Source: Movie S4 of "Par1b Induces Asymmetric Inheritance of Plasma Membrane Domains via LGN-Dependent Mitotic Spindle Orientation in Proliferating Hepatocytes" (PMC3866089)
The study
The authors ask how dividing liver cells orient the mitotic spindle and the division relative to their apical-basal polarity, and which proteins control this. They use rodent liver tissue and cultured lines. In hepatocytes the apical membrane faces a small lumen, the bile canaliculus, shared between neighbouring cells.

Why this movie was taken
It follows live divisions in WIF-B9, a second polarized hepatocyte line used alongside HepG2; no knockdown or overexpression is stated for this movie. Two fields are shown side by side, both labelled WIFB. Grey is brightfield; yellow is chromatin, labelled with the DNA dye DRAQ5. There is no fluorescent apical marker; red arrowheads, where they appear, mark the bile canaliculus. Time-lapse confocal microscopy, 15 min per frame, with a printed clock running from 0 to 345 min; played at 7 frames per second. Scale bars 10 µm.

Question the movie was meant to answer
When a polarized WIF-B9 cell divides, how is the division placed relative to the bile canaliculus, and what happens to the apical membrane and lumen?

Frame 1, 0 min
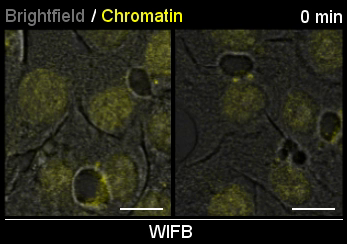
WIF-B9 cells, a hybrid line derived from rat hepatoma cells and human fibroblasts, polarize much as hepatocytes do: neighbours build a shared apical lumen, the bile canaliculus, sealed by tight junctions, while the rest of their surface is basolateral. Transporters in the apical membrane normally pump bile components into this space. Division challenges that arrangement, because astral microtubules pulled by cortical motors set the spindle axis, and the cleavage furrow, cutting across that axis, decides whether both daughters, or only one, inherit apical membrane. The movie tests where a cell with an existing lumen places that cut.

At the start, the clearly visible cells in both fields are in interphase. DRAQ5 fills broad, rounded nuclei with diffuse, mottled chromatin, and no condensed chromosomes or metaphase plate can be seen. The monolayer is already polarized: smooth-walled, nucleus-free cavities up to nearly 10 µm across lie between or beside nuclei and are probably canaliculi, although without an apical marker their identity rests on shape and position. Several nuclei sit close to a cavity, so these cells could enter mitosis with an apical surface on one side. The DRAQ5 signal along some cavity edges is probably dye in pericanalicular vesicles or dye exported into the lumen, rather than chromatin.

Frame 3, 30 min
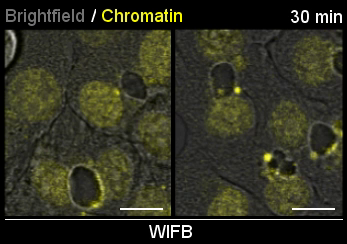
The cells remain in interphase: DRAQ5 still fills rounded nuclei, with no condensed chromosomes or metaphase plate. Nearly all nuclei brighten together, including the one beside the left field's upper putative canaliculus, so the dye is probably still loading and the brightening says nothing about prophase.

The lumina persist while their walls change shape. The upper cavity in the right field goes from broad to narrow, with its long axis now pointing toward the adjacent nucleus, so that its edge nearly touches it. Lumen shape depends on fluid secretion, tight-junction sealing and the pericanalicular actomyosin cortex, so local contractility or movement of the neighbours probably reshaped it; a shift in focal plane could contribute.

Compact DRAQ5 spots beside the right-field cavities brighten, mostly by 15 min. They are too small to be nuclei and are probably dye collecting in acidic pericanalicular lysosomes, which cluster near the apical pole in hepatocytes.

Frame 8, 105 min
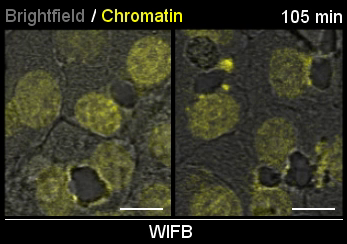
The monolayer remains in interphase, and no cell yet shows a convincing sign of entering mitosis. DRAQ5 goes on brightening modestly in most nuclei. In the left field, the nucleus beside the upper putative canaliculus looks coarsely clumped by 105 min, but it is only as bright as another nucleus nearby and its outline persists, so continued dye loading and interphase heterochromatin explain it better than early condensation.

The lumina remodel without division. The large cavity between two left-field nuclei keeps its smooth oval form until about 75 min, then becomes angular and scalloped; the large right-field cavity turns lobed over the same period. Uneven actomyosin tension or a drop in luminal pressure could buckle the apical walls, and stress from dye and illumination could contribute. Meanwhile two or three small cavities beside the lower right-field nucleus consolidate into one about 5 µm across by 105 min, as if small lumina or vacuoles had fused.

From about 60 min, a round, granular, DRAQ5-poor compartment emerges beside the right field's upper cavity, where a nucleus had been. It is probably a vacuole or a lumen whose microvillar wall is seen face-on, perhaps displacing that nucleus.

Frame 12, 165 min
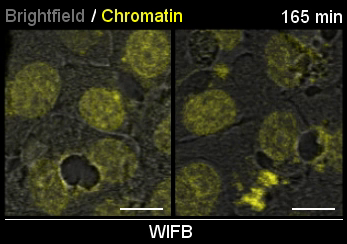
The cell beneath the small lower lumen in the right field has entered mitosis. Its DRAQ5 signal is still diffuse and nuclear at 135 min, clumps coarsely by 150 min, and by 165 min is packed into bright, irregular masses with no nuclear outline. Condensin-driven compaction and nuclear envelope breakdown would explain this. The ragged shape and small outlying spots suggest prometaphase, with chromosomes still being captured by the spindle, although some spots may be dye-filled vesicles. The spindle axis cannot yet be read.

The adjacent putative canaliculus is open at 135 min, shrinks to an irregular remnant by 150 min, and persists as a narrow cavity between the chromosomes and the neighbouring nucleus. Mitotic rounding may be squeezing it, or the focal plane may have shifted; apical contact has probably not been lost.

Other clearly visible nuclei stay in interphase. A separate cavity near the right field's outer edge, beside another nucleus, is smooth at 120 min and breaks into a granular cluster of small compartments between 135 and 165 min, perhaps through lumen collapse or vacuolation.

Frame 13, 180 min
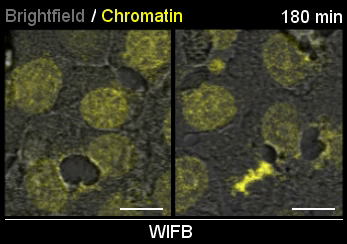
The dividing cell in the right field has gathered its chromosomes into a plate, and one end of that plate points at the lumen. The separate DRAQ5 masses of 165 min have become one continuous band about 10 µm long by 180 min, supporting the earlier prometaphase reading. Kinetochore microtubules and chromosome-arm motors are probably bringing the chromosomes to the spindle equator. The ragged edges and splayed ends suggest late prometaphase or early metaphase, with alignment still incomplete.

The spindle is unlabelled, but its axis should lie across the plate, putting the poles to either side of the line toward the lumen. If this holds, the furrow would cut toward the apical surface and could give both daughters a share, though the spindle may still rotate.

The putative canaliculus stays open and looks rounder, almost touching the plate's end, so mitotic entry has not abolished the lumen. Visible nuclei elsewhere remain in interphase.

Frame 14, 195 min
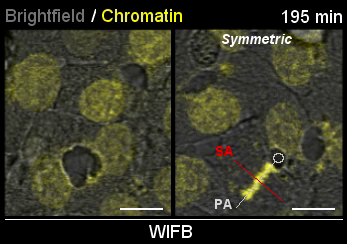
The dividing cell has reached metaphase, with its spindle set across the direction of the lumen. DRAQ5 shows the splayed band of 180 min tightened into a straight, compact plate, as expected once sister kinetochores are attached to opposite poles and balanced. The plate has also swung by roughly 15°, so that its long axis now runs almost straight toward the putative canaliculus. Cortical dynein pulling on astral microtubules may have rotated the spindle, although late-aligning chromosomes could also have straightened the band.

The authors' overlay supports this reading: SA, presumably the spindle axis, is drawn across the plate, nearly perpendicular to PA, presumably the polarity axis through the circled lumen. Their "Symmetric" label classifies the division, but the chromatids have not separated and no furrow is visible. If this orientation holds, the furrow should cut toward the lumen and could give both daughters apical membrane. The lumen remains beside the plate's end, and the other visible nuclei stay in interphase.

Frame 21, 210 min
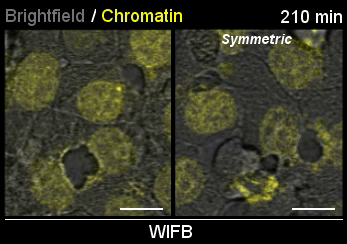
The dividing cell has left the compact metaphase arrangement of 195 min and has probably begun anaphase. The straight DRAQ5 plate has become a broken ring about 11 µm wide, with dense chromatin on opposite sides, still joined below, and a DRAQ5-poor centre. Once the checkpoint is satisfied, APC/C activates separase, which cuts cohesin so that kinetochore microtubules can pull the sisters apart. Two sets seen obliquely could look like this, but so could an intact plate whose spindle has tipped toward the viewer, exposing its ring-like face. Segregation is therefore not yet certain, and the spindle axis can no longer be read reliably.

A smooth, chromatin-free dome now bulges next to the lumen and chromosomes. It is probably cortex pushed out by actomyosin-driven pressure, as in anaphase blebbing, although rounding or a focus shift could also expose it. I cannot identify a furrow. The lumen remains round and open beside the chromosomes, so the apical compartment has survived this step.

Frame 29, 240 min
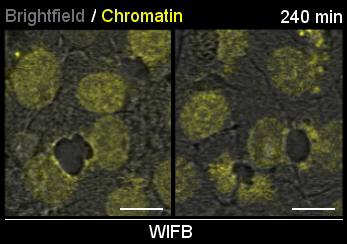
The dividing cell has completed chromosome segregation and placed its two daughter chromatin sets on either side of the canaliculus. By 225 min the broken DRAQ5 ring has resolved into two separate masses, with centres about 7-8 µm apart. This makes anaphase the better reading of 210 min than a tipped metaphase plate. The spacing then grows little, to about 8 µm. The chromatin is already much dimmer and more diffuse than the metaphase plate at 225 min and fades slightly more by 240 min, consistent with telophase decondensation and nuclear reassembly.

The authors' arrowhead at 225 min marks the lumen at one end of the gap between the masses, and a faint boundary runs from it between them. This is probably the cytokinetic furrow or new daughter-daughter contact, though abscission cannot be seen. Both daughters appear to border the lumen, supporting the "Symmetric" label and shared inheritance of apical membrane.

The lumen loses its round outline and becomes lobed without becoming smaller, so furrowing and daughter spreading probably deform its wall rather than close it. The cortical dome is gone by 225 min, as expected if it was a transient bleb.

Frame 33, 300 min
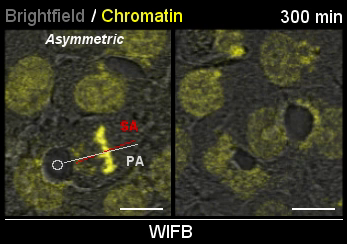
A second cell, beside the large left-field lumen, enters mitosis and points its spindle at that lumen, the opposite of the right-field division. Its nucleus is still diffuse at 255 min. By 270 min DRAQ5 shows condensed chromosomes in a horseshoe open toward the lumen, as in prometaphase, when chromosomes gather around the forming spindle; a pole may lie in that opening. They line up by 285 min and form a narrow metaphase plate about 11 µm long by 300 min.

The plate stands broadside to the canaliculus, so the drawn SA nearly coincides with PA. A furrow along this plate would leave the lumen with the nearer daughter, hence "Asymmetric", but no segregation is visible yet. Faint DRAQ5 granules lie between plate and lumen, probably pericanalicular vesicles that stay on the apical side. The scalloped lumen rounds up as the cell enters mitosis, perhaps through changed cortical tension or junctional pull; its area falls only by about 15%, within its interphase range.

In the right field, the daughters' dim, diffuse chromatin still flanks their small open lumen, supporting shared inheritance. A cluster of bright, round DRAQ5 bodies at that field's edge at 255-270 min could be a fragmented dying nucleus or dye-filled vesicles.

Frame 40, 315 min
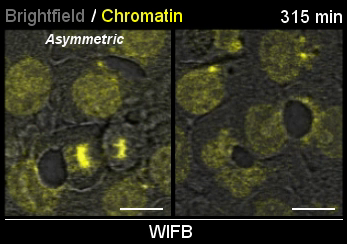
The dividing cell in the left field has segregated its chromosomes along the polarity axis and is cleaving so that only one daughter keeps the canaliculus. The single DRAQ5 plate of 300 min is now two compact sets about 9 µm apart, one facing the lumen and the other on the far side. Fine projections from the far set point back toward its partner, as expected of chromosome arms trailing behind kinetochores in late anaphase.

A boundary notched at both ends now crosses the cell close to where the plate stood. This is where central-spindle and astral signals would activate RhoA and assemble the actomyosin ring. Ingression looks deep, but abscission cannot be judged. The far daughter is rounded, looks smaller in this plane, and has no visible lumen contact, supporting "Asymmetric" inheritance.

The lumen stays open, with its wall flattened against the near daughter. The right-field daughters still flank their small lumen.

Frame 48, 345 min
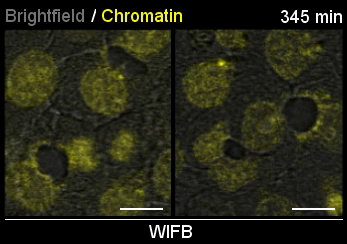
The left-field daughters are leaving mitosis with the canaliculus still beside only one of them. Their compact DRAQ5 sets swell and dim by 330 min and become rounded, diffuse masses by 345 min, as expected when Cdk1 substrates are dephosphorylated, chromatin decondenses and nuclear envelopes re-form. The sets move from about 9 µm apart at 315 min to about 11 µm at 330 min and 10 µm at 345 min, so most segregation was over by 315 min and a little late elongation or daughter spreading followed. The rounded cell outlines and notched boundary fade, probably as the daughters flatten and re-adhere, though focus could contribute; abscission cannot be judged.

The arrowheaded lumen stays open, with the near daughter's nucleus against its wall, while the far daughter shows no lumen contact in this plane. It would probably have to build a new apical surface or rejoin a lumen later.

The right-field daughters still flank their small lumen 120 min after separating. At that field's edge a compact DRAQ5 mass, as bright as mitotic chromosomes, appears at 330 min and is dimmer by 345 min; it may be another cell leaving mitosis or a dying nucleus, but the edge cuts it off. WIF-B9 cells can therefore divide either way without losing the lumen, but two divisions cannot show how often, or what selects the axis.

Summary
WIF-B9 cells share canaliculus-like lumina with their neighbours, so the spindle axis decides whether a furrow splits a dividing cell's apical surface or leaves it with one daughter. All clearly visible cells are in interphase until about 135 min, while lumina change shape without division and, beside the first cell to divide, small cavities consolidate into one.

In the right field, a cell beside that small lumen condenses its chromosomes at 150-165 min. Its DRAQ5-labelled plate forms at 180 min and swings by about 15° to point at the lumen at 195 min. The sister chromatin sets are apart by 225 min, one on each side of the lumen, and their nuclei still flank it at 345 min.

In the left field, a cell beside a large lumen is in prometaphase at 270 min and holds a plate broadside to the lumen at 300 min. By 315 min it has segregated along the polarity axis and is cleaving, leaving one daughter beside the lumen and the other away from it. Both form diffuse chromatin masses by 345 min. Both lumina remain at the end: the right one shrinks at mitotic entry and then recovers, while the left one mainly changes shape.

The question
The movie answers this partly. Division can be placed either way. At 195 min the spindle axis lies across the polarity axis, and at 225-240 min both daughters border the lumen. At 300 min the two axes nearly coincide, and at 315-345 min only one daughter borders it. The lumen survives both divisions.

Placement and lumen persistence are therefore clear in these two cells, within one focal plane. Partition of apical membrane is inferred from position, because neither apical membrane nor tight junctions are labelled. Spindle axes come from chromosome plates. Two divisions cannot show which orientation is commoner or what sets it.

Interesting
1. The right lumen shrinks transiently as its cell enters mitosis: about 21 µm² in this plane at 135 min, a remnant at 150 min, roughly 14 µm² at 165-180 min, and 20 µm² or more again by 225-240 min. The left one loses its scallops and only about 15% of its area between 255 and 300 min, within its interphase range. Mitotic cortical tension or altered secretion could squeeze or round a lumen. Confidence is low to moderate, because focus also drifts. Volumetric imaging of an apical marker, with and without ROCK inhibition, would test it.

2. The symmetric division occurs at a small lumen beside the plate's end, and the asymmetric one at a large lumen facing the plate. Apical size or cell geometry could bias cortical capture of astral microtubules. With one case of each, this is only a guess. Lumen size could be plotted against spindle angle in many cells, then changed by modulating secretion.

3. The far left-field daughter's chromatin looks smaller than that of the lumen-bordering daughter from 315 min, when both sets are still condensed, through to 345 min, and it is not brighter. An off-centre cut through the far set is therefore the simplest reading; slower nuclear reassembly or a smaller daughter remain possible, with low confidence. Three-dimensional imaging of a nuclear-import reporter and cell volume, followed until the far daughter builds a lumen, would test it.

